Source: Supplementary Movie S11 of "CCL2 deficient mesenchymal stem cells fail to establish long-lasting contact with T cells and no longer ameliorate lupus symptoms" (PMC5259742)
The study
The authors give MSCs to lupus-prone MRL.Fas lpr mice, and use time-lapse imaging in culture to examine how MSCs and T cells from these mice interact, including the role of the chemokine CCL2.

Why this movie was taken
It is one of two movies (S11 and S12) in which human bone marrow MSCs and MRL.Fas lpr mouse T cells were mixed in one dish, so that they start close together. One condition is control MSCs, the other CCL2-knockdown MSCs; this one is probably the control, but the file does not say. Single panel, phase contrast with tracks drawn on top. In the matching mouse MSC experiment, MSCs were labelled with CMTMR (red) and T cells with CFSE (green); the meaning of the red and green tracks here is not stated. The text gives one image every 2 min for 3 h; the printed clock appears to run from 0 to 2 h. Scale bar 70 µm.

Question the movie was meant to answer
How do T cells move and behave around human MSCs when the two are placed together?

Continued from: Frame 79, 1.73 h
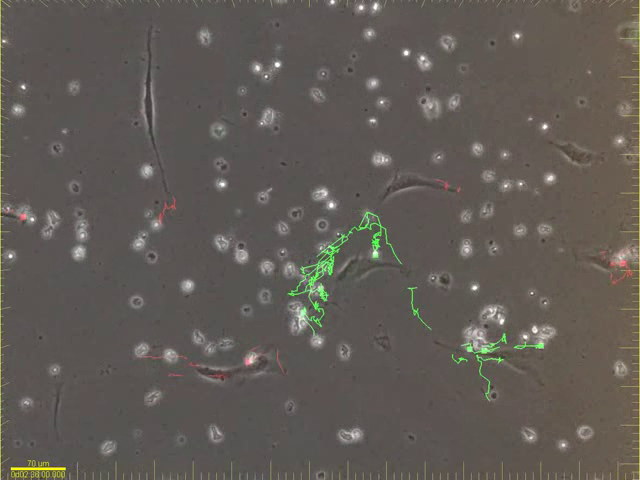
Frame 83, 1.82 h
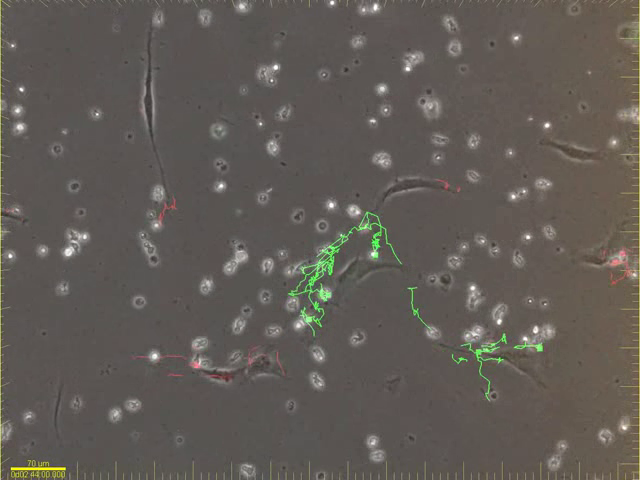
T cells now engage the lower-left MSC together and then let go, while groups at two other MSCs break up. Over eight minutes by the printed clock, the three that had stopped short of it reach its upper edge within about four minutes and line up there, joined by a neighbour from the left; the line then scatters, leaving a touching pair at the left tip. The T cell already on the upper edge departs too. Arriving together fits a shared local cue, or cells following one another, but adhesion stays weak.

The group beside the central MSC's lower flank loosens as several crawl off, though a few remain, as does the one beyond the bend. At the lower-right MSC, the outer cluster mostly disperses and one T cell crawls off past the near tip.

Beside the upper-left MSC, a round T cell becomes irregular and moves roughly 25 µm to its process, supporting rounding as a reversible pause. The short and right-hand MSCs become slimmer spindles.

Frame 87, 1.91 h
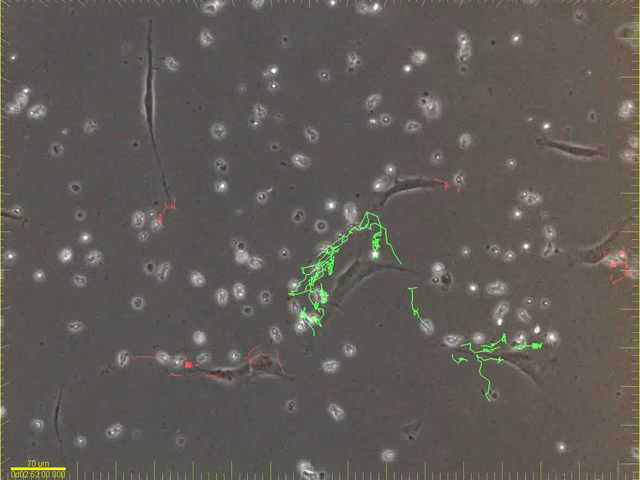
T cells are re-engaging MSC ends, some resuming movement after long pauses. By the printed clock, eight minutes pass, reaching 2 h 52 min, close to the stated 3 h. The round T cell left of the lower-left MSC flattens, polarises and shifts slightly toward it, so its long stillness was a reversible pause. At the tip, a contacting pair separates: one backs off to meet it, while another T cell arrives from below. This convergence could reflect MSC cues or T cell–T cell adhesion.

T cells from above appear to crawl about 30 µm to the short MSC's near end, and another reaches its far end. The one at the upper-left MSC's process moves off past the tip. At the central MSC, the T cell beyond the bend stays on the MSC's edge and the lower-flank group stays in place, while two T cells below move away. T cells still line the lower-right MSC's upper edge.

The central MSC extends its right-hand process and also spreads its lower arm back toward the flank group, to within about 20 µm, probably by actin-driven protrusion; here the MSC approaches the T cells. Retention remains selective, with CCL2's role unresolved.

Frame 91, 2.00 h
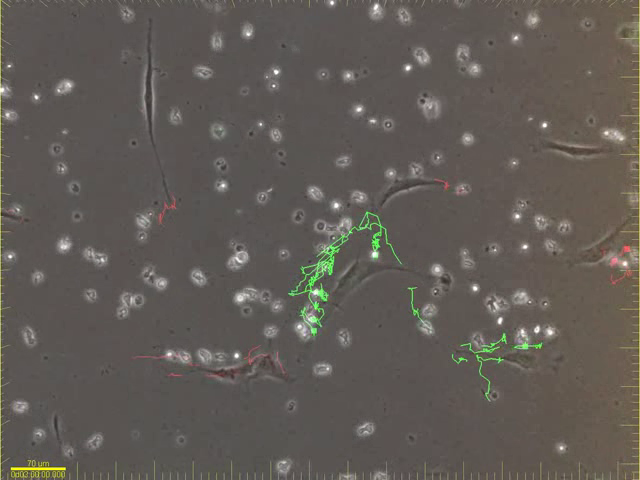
T cells are still trading places on MSCs as the recording ends, about eight minutes later by the printed clock. At the lower-left MSC's left arm, one T cell crawls about 60 µm away, while another moves down roughly 25 µm, mostly in the last four minutes, to join a row beside the arm. Shared MSC cues or T cell–T cell adhesion could align them. A T cell near the upper-left MSC's process tip also leaves, crawling about 60 µm to other T cells.

The T cell beyond the central bend remains on the MSC's edge. The lower-flank group remains about 20 to 30 µm outside the visible edge, and other T cells gather where the upper flank used to be, some 50 µm from the body. Those places may keep adhesive matrix or bound chemokine, or the T cells may simply hold one another.

Two MSCs contract: the slim lower-left spindle shortens by about half, and the lower-right MSC pulls in its tail late, yet T cells stay along its upper edge. Retention therefore varies by site and is mostly reversible; whether CCL2 sustains it depends on knowing which MSCs lack it.

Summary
Human MSCs act as slow, moving, adhesive platforms in a population of actively crawling T cells. By the printed clock, the recording covers 3 h (final label, 2.00 h). T cells alternate between rounding up and polarised crawling; motile cells typically cover about 3 µm/min and persistent runs reach 6 to 7 µm/min, presumably by actomyosin motility. They touch MSCs, pause or slide along them, and usually leave. One T cell beyond the central MSC's bend stays from about 1 h 10 min to the end and travels about 25 µm with the MSC's edge. T cells also stay for over an hour on an MSC at the right margin of the field. Clusters form away from MSCs too, and most disperse.

The MSCs change shape and place. The right-hand MSC contracts from about 1 h 30 min, rounds by about 1 h 50 min, re-spreads by 2 h, and ends as a spindle. The central MSC slides toward its concave side and, from about 2 h, leaves its outer flank. By the end, T cells line the lower-right MSC and lie close beside the lower-left one, while many near the central MSC are 20 µm or more from its visible edge. Unequal, reversible adhesion explains the contacts best; local chemokine sensing may add to it.

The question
The movie answers the question partly. T cells move freely around human MSCs and sample them repeatedly; most contacts are brief, but some T cells linger. The frames at 1.04, 1.53 and 2.00 h (clock 1 h 34 min, 2 h 18 min and 3 h) show the T cell held beyond the central bend. The 1.64 h frame shows cells leaving the lower-left MSC, and 1.82 h shows a group arriving and scattering. Directed approach is not established: starting proximity, T cell–T cell adhesion, MSC movement and selective tracking could produce similar patterns.

Several MSCs carry faint fluorescence of two kinds, and the two track sets match them: one set on the central and lower-right MSCs, the other on the remaining MSCs. The companion movie S12 shows the same pairing. Control and CCL2-knockdown MSCs therefore probably share each dish, making the comparison internal. The central and lower-right MSCs carry far more drawn track than the others, which would fit stronger holding by one population, but few MSCs are in view, starting density differs, and the identity of each label is not stated. CCL2's role stays open.

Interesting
First, MSCs migrate as well as reshape. Between 0.00 and 2.00 h, the lower-right MSC's body shifts roughly 100 µm toward an area where T cells gather, and the right-hand MSC moves about 125 µm. I am confident of the movement, but not that T cells cause it. Tracking MSCs with and without T cells, and blocking myosin, would test this.

Second, one T cell is towed. Beyond the central bend it shifts with the MSC edge, which itself moves about 28 µm, so it probably adheres to the MSC rather than the dish. It could be an arrested or dying cell. ICAM-1/VCAM-1 staining, integrin blockade, calcium imaging and a viability dye would separate these.

Third, other T cells stay behind when the MSC edge withdraws, as at the central flank after 1.53 h, and one pauses on ground the lower-left MSC had covered earlier, at 1.53 to 1.64 h. MSCs may leave adhesive matrix or bound chemokine; ordinary dish attachment is equally plausible. Removing MSCs, then adding T cells and staining fibronectin and CCL2, would test this.

